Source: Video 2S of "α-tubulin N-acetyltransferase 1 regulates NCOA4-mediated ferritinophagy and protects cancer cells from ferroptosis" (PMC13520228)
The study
The authors silence ATAT1, the enzyme that acetylates alpha-tubulin at lysine 40, in human cancer cell lines and examine autophagy, mitochondria, iron handling and cell death.

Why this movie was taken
To follow autophagic flux in living cells, for comparison with a matching movie of the other siRNA condition. H1299 human lung cancer cells stably express mRFP-EGFP-LC3 and were transfected with siRNA against ATAT1 (siATAT1). LC3 marks autophagosomes. Spots with both mRFP and EGFP (yellow) are read as autophagosomes; mRFP-only spots (red) as autolysosomes, because EGFP is quenched after fusion with lysosomes. Single merged panel, spinning-disk confocal, 60x objective. One image every 20 min for 50 h, starting 24 h after transfection (151 frames). No clock or scale bar is visible in the supplied frames.

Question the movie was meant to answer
How do the number, colour and position of LC3 spots in the cells change, if at all, over the recording?

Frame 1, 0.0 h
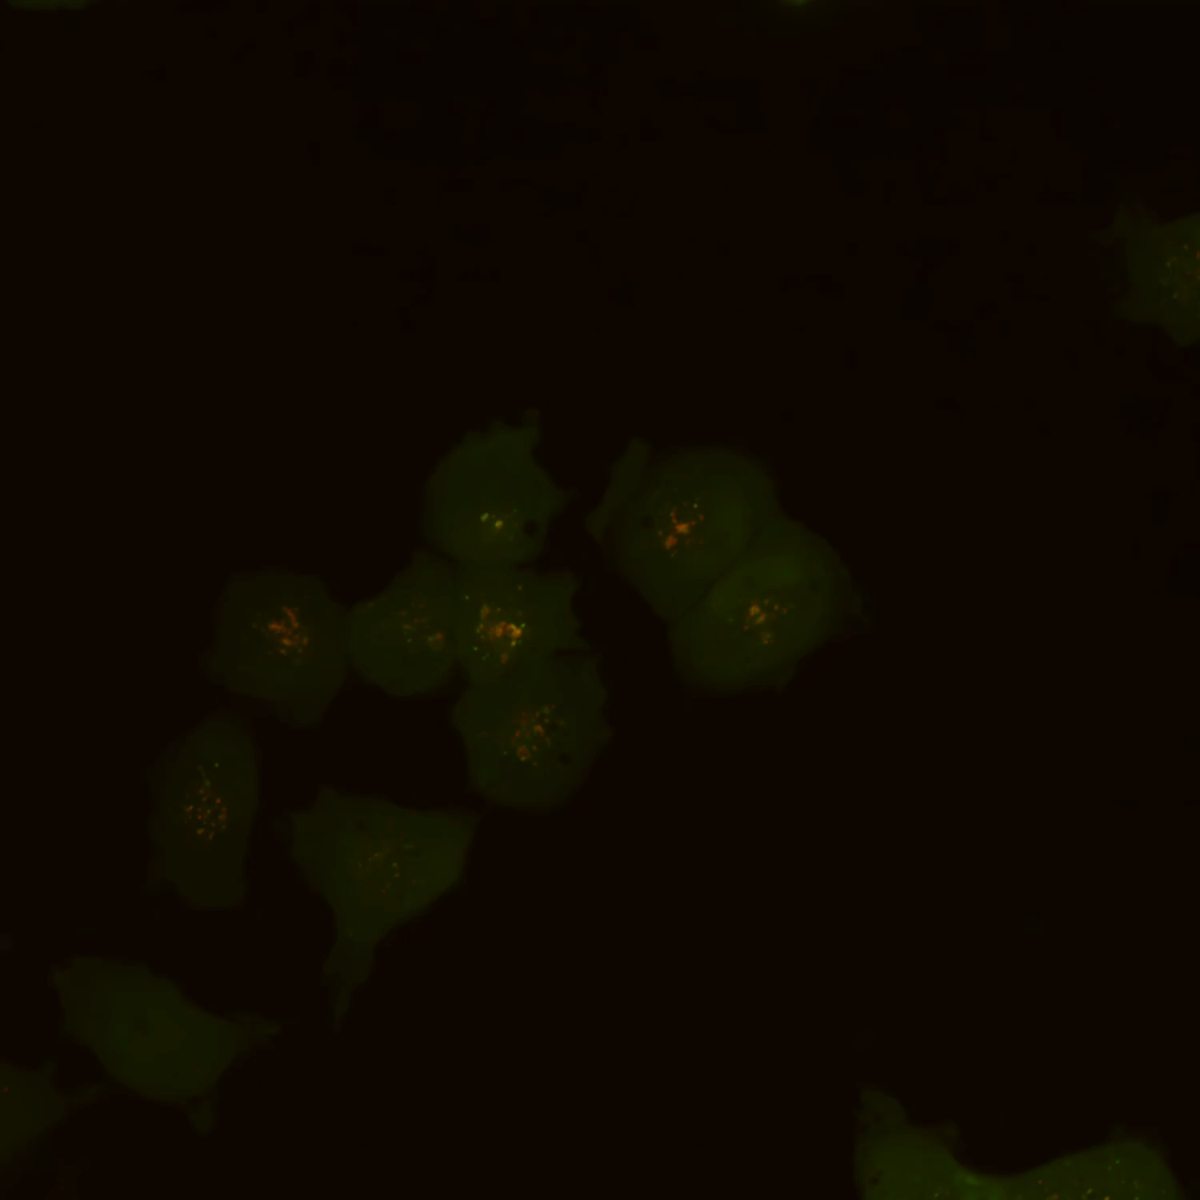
These H1299 lung cancer cells carry LC3, a protein that is conjugated to lipid on growing autophagosome membranes, fused to both mRFP and EGFP. Unconjugated LC3 stays diffuse. A new autophagosome carries both signals, and once it fuses with a lysosome, acid quenches EGFP while the more acid-stable mRFP persists until it is degraded. The balance of the two spot types therefore reports both formation and maturation. Microtubules link these steps: in other cells, dynein carries autophagosomes inward to the lysosome-rich region around the centrosome, and tubulin acetylation has been proposed to aid motor-driven transport and fusion. Silencing ATAT1 tests that link, if this is indeed the siATAT1 movie.

At 24 h after transfection, autophagy is already running and reaching acidic compartments in most cells. mRFP-dominant spots, probably autolysosomes, gather in one compact central cluster per cell, as expected if inward transport works, with a few dual-positive autophagosomes among or just outside them. The cells differ: one at the top of the group holds only a few, mainly dual-positive spots, and an elongated neighbour has almost none, its LC3 remaining diffuse. The cells are spread and attached, with no overt sign of death. Knockdown may still be incomplete, and a single frame cannot measure flux.

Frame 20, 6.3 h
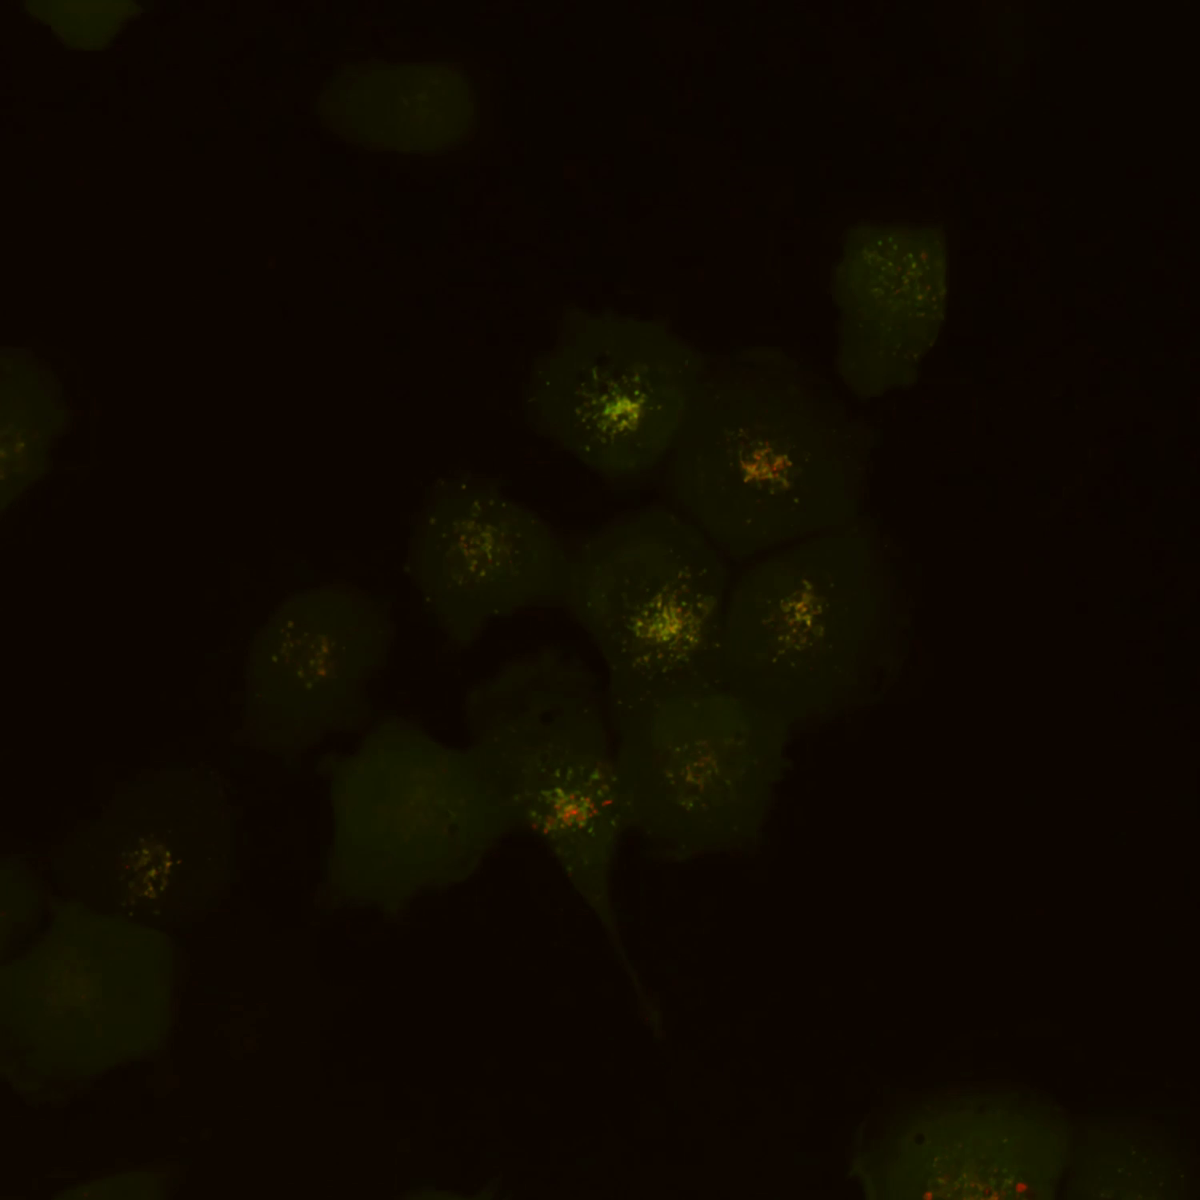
Autophagosomes are now accumulating faster than they are acidified or cleared, most clearly in the central group. For about 2 h the spots stay sparse and mainly mRFP-dominant. From about 3.3 h dual-positive spots multiply, and the top cell, which began with only a few, now has a dense cluster of them. Its central neighbour shifts from mostly mRFP to mostly dual-positive spots. This could mean more autophagosome formation, slower fusion, or weaker lysosomal acidification; spot colour alone cannot separate these.

Inward transport has not failed outright, because the new spots still concentrate in one central region, though many scatter around it. Acidification also persists, as the cell to the right of the top cell keeps a strongly mRFP-dominant cluster. The response is uneven: two lower-left cells keep LC3 largely diffuse, perhaps from differing knockdown or autophagic state.

The cells remain motile: one crawls up from below to join the group, trailing a thin tail, its mRFP-rich core fringed by dual-positive spots.

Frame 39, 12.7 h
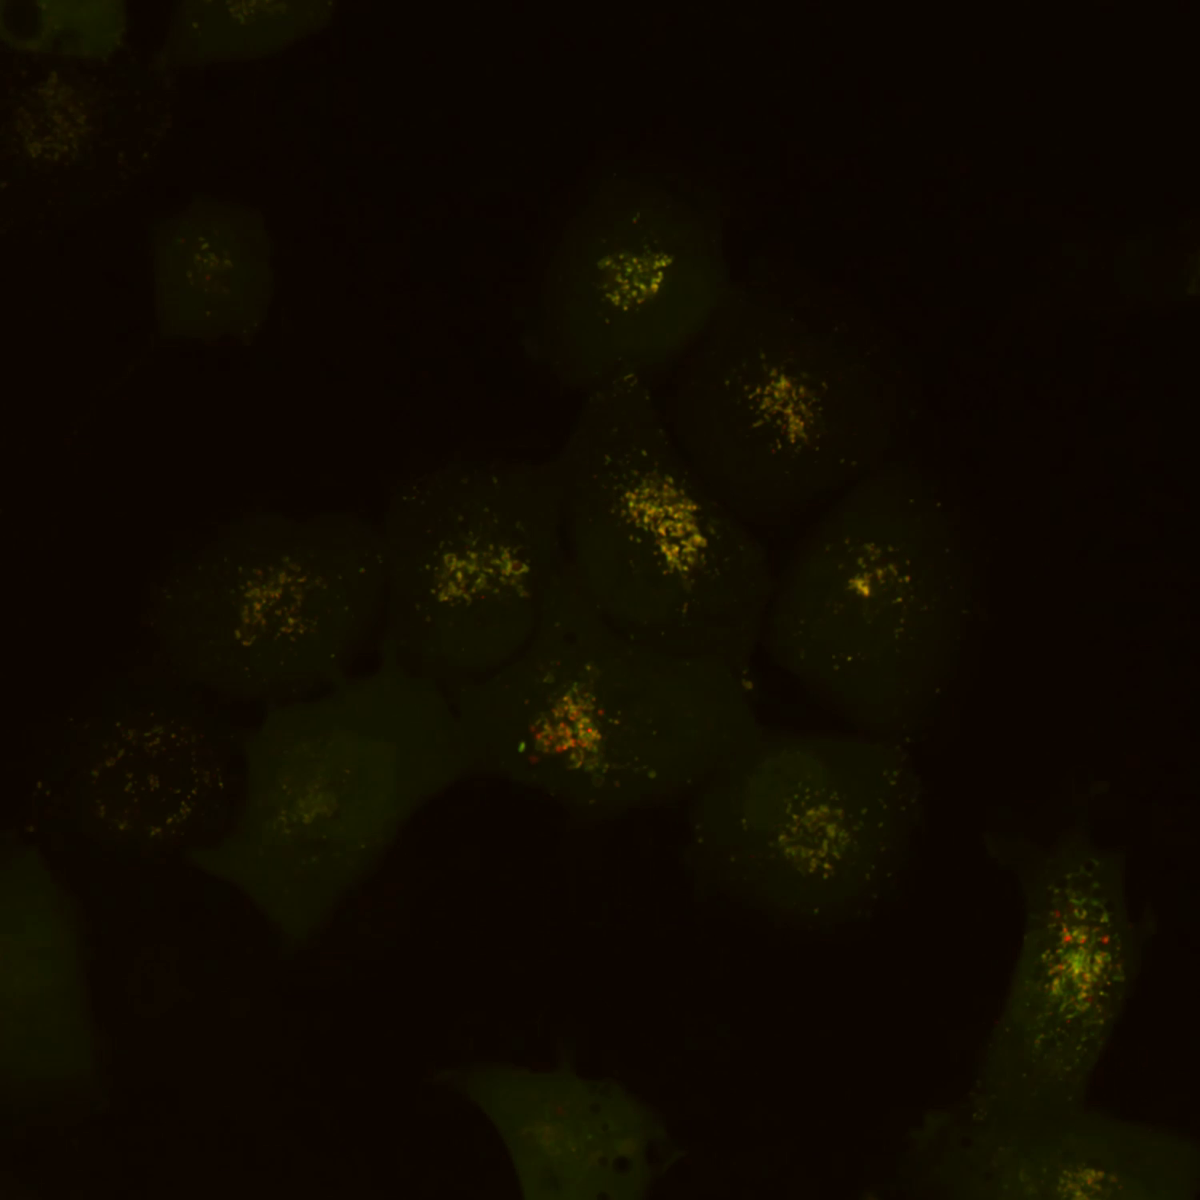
Autophagosome build-up now spreads to cells that had been clearing well, while inward transport keeps working. The central cell's juxtanuclear cluster grows larger and denser, mostly of dual-positive spots. The cell to the right of the top cell, which I cited for its acidified cluster, shifts from mRFP-dominant toward dual-positive, mostly between 6.3 and 9 h, and then holds there. One formerly diffuse lower-left cell gains a faint cluster. Because the spots reach the cell centre yet keep EGFP, the delay probably lies at fusion or acidification, though faster formation still fits.

The block is not complete. The tailed cell briefly becomes richer in dual-positive spots, then by 11.7 h draws in its tail and regains a strongly mRFP-rich core, so its lysosomes can still quench EGFP. Clustering can also be lost: at the far lower left, one cell's compact cluster scatters into a ring by 11.7 h, perhaps through altered microtubule organisation or preparation for division. No cell in the group is overtly dying.

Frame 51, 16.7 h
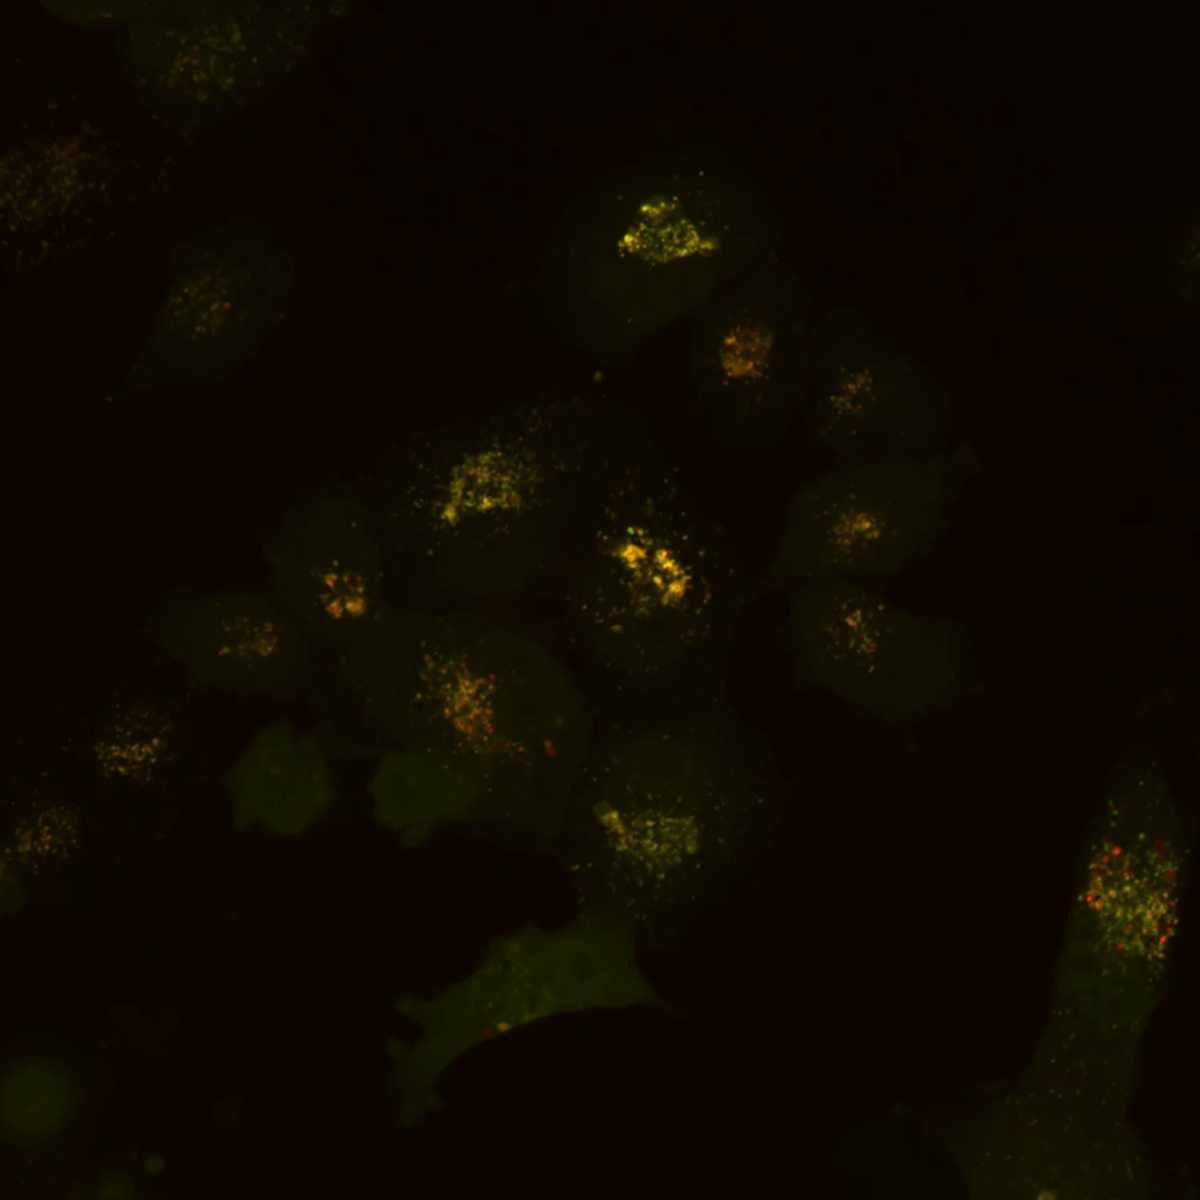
Cell division now interrupts the build-up, with at least five cells in the group dividing within 4 h. The far lower-left cell whose spots formed a ring yields two spot clusters by 14.3 h, so that scattering was preparation for mitosis, not a lasting transport defect. The rightmost cell rounds up by 14.3 h and is two cells by 15.3 h. The cell to the right of the top cell, its left-hand counterpart and the largely diffuse lower-left cell follow by 16.7 h.

Spots disperse or thin before rounding, probably as interphase microtubules give way to the spindle, and some rounded cells keep one or a few bright foci. Most daughters regather theirs into small clusters within about an hour, so inward transport recovers quickly. Several clusters lean toward mRFP; in other cells, mitosis represses autophagosome formation [PMC7138195], while existing ones here may go on acidifying. Division shares the backlog unevenly: in the right-of-top and left-hand pairs one daughter starts with about 3 to 5 times its sister's mRFP spot signal, although the rightmost pair is nearly even.

Undivided cells go the other way: the top and central cells hold brighter, coarser, mainly dual-positive clumps, suggesting continued accumulation with clustering or enlargement.

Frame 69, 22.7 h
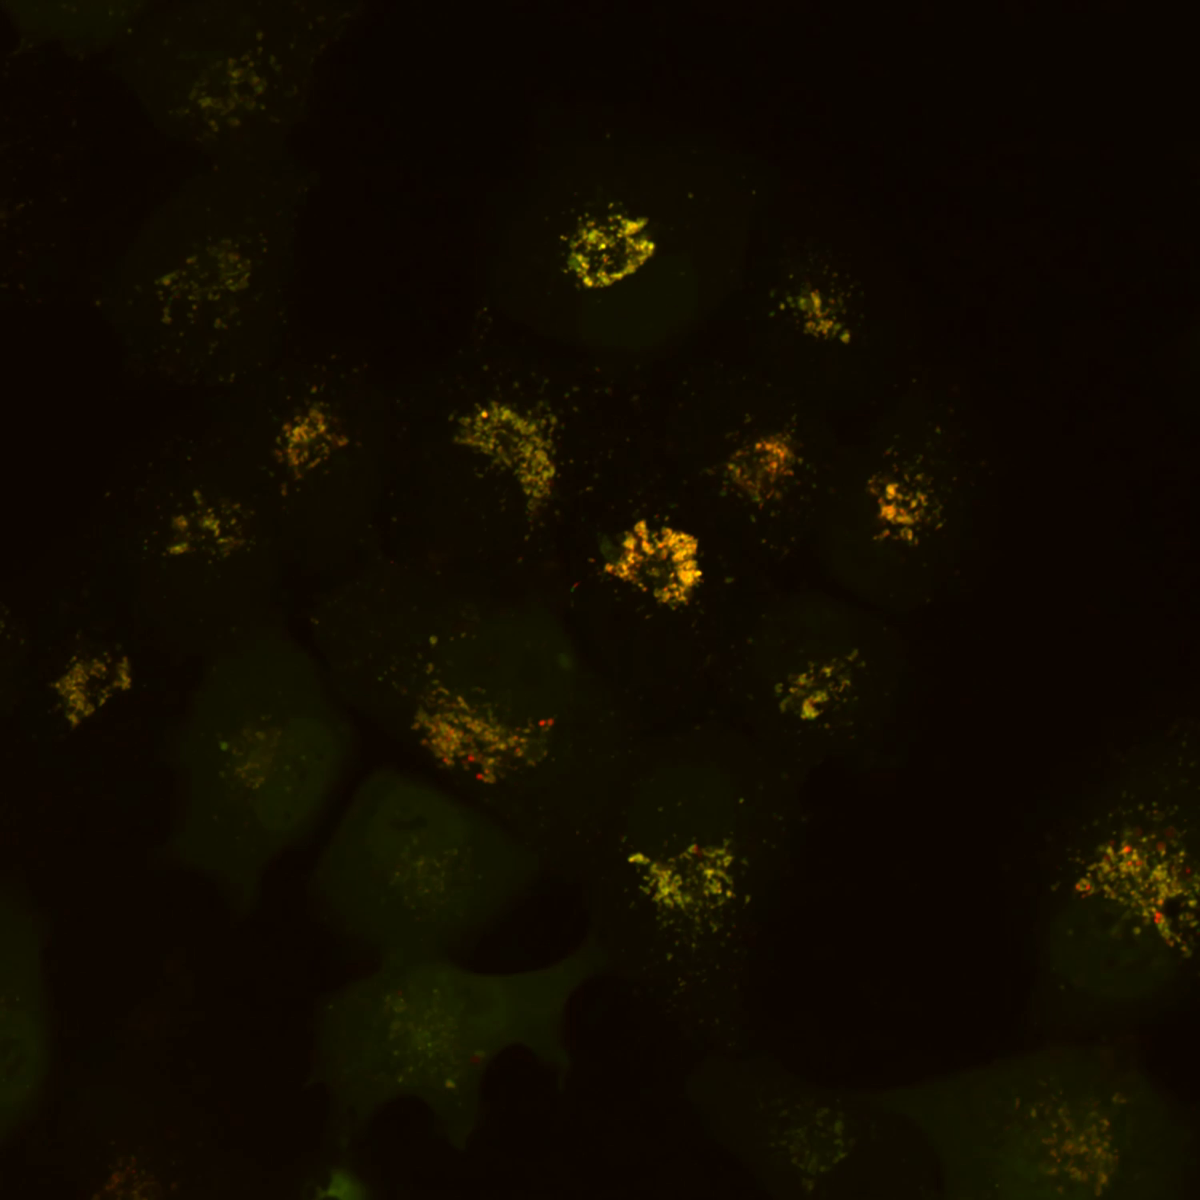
The divisions stop in the group, and autophagosome build-up resumes, but only in some daughters. Of the two born to the cell right of the top cell, one stays mRFP-leaning while its sister turns mostly dual-positive from about 20 to 21 h. The rightmost pair also diverges: one gains a brighter, coarser, mixed cluster, the other becomes more dual-positive. The left-hand pair splits the same way. Sisters began with similar spot colour, and in all three pairs the mRFP-leaning sister is the one that started with more spots. Unequal inheritance of autolysosomes, and perhaps of lysosomes, is therefore a likely cause, and any relief from mitosis was temporary and unequal.

The central cell draws its scattered spots into a dense horseshoe, and the top cell's cluster becomes a ring. Inward transport therefore persists; the hollow may be the centrosome-Golgi region. The top cell remains dual-positive, but the central cluster shifts modestly toward mRFP by 22.7 h, suggesting slow acidification of its backlog rather than a fixed block.

The diffuse-LC3 daughters respread within 1 to 2 h. They and the elongated cell then gain faint central spots, so autophagosomes now form there too. No cell in the group is overtly dying.

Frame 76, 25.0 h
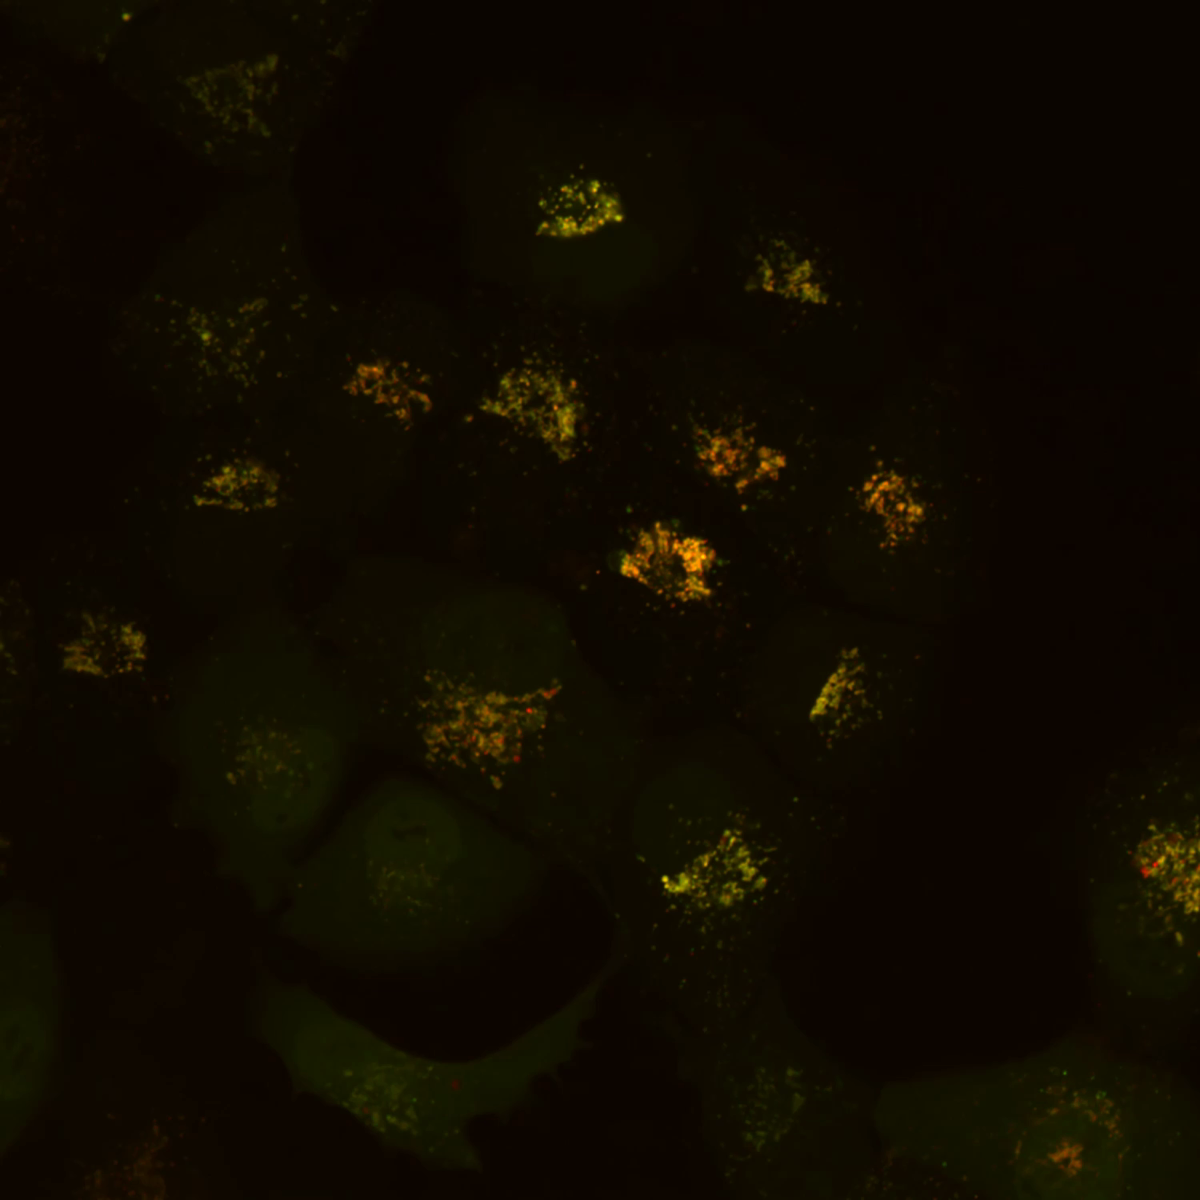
Autophagic flux settles into a different balance in each cell, with no general rise or collapse. The daughter just right of centre keeps its mRFP-leaning cluster, which becomes coarser, while its sister stays dual-positive; the rightmost pair also remains split. Because these differences persist for hours, they probably reflect lasting differences in lysosome capacity or autophagosome formation rather than a passing effect of division.

The central cell keeps its large, mixed cluster leaning toward mRFP, so acidification continues but does not clear the backlog. The top cell stays strongly dual-positive as its ring narrows to a crescent. Toward the lower right, a cell with scattered spots gains a small mRFP-rich core by about 24.7 to 25 h, suggesting that inward delivery and acidification still work there.

Clusters stay compact even as cells shift position, and the elongated diffuse-LC3 cell remodels its protrusions into a curved body with only faint spots. No cell in the group visibly divides or overtly dies.

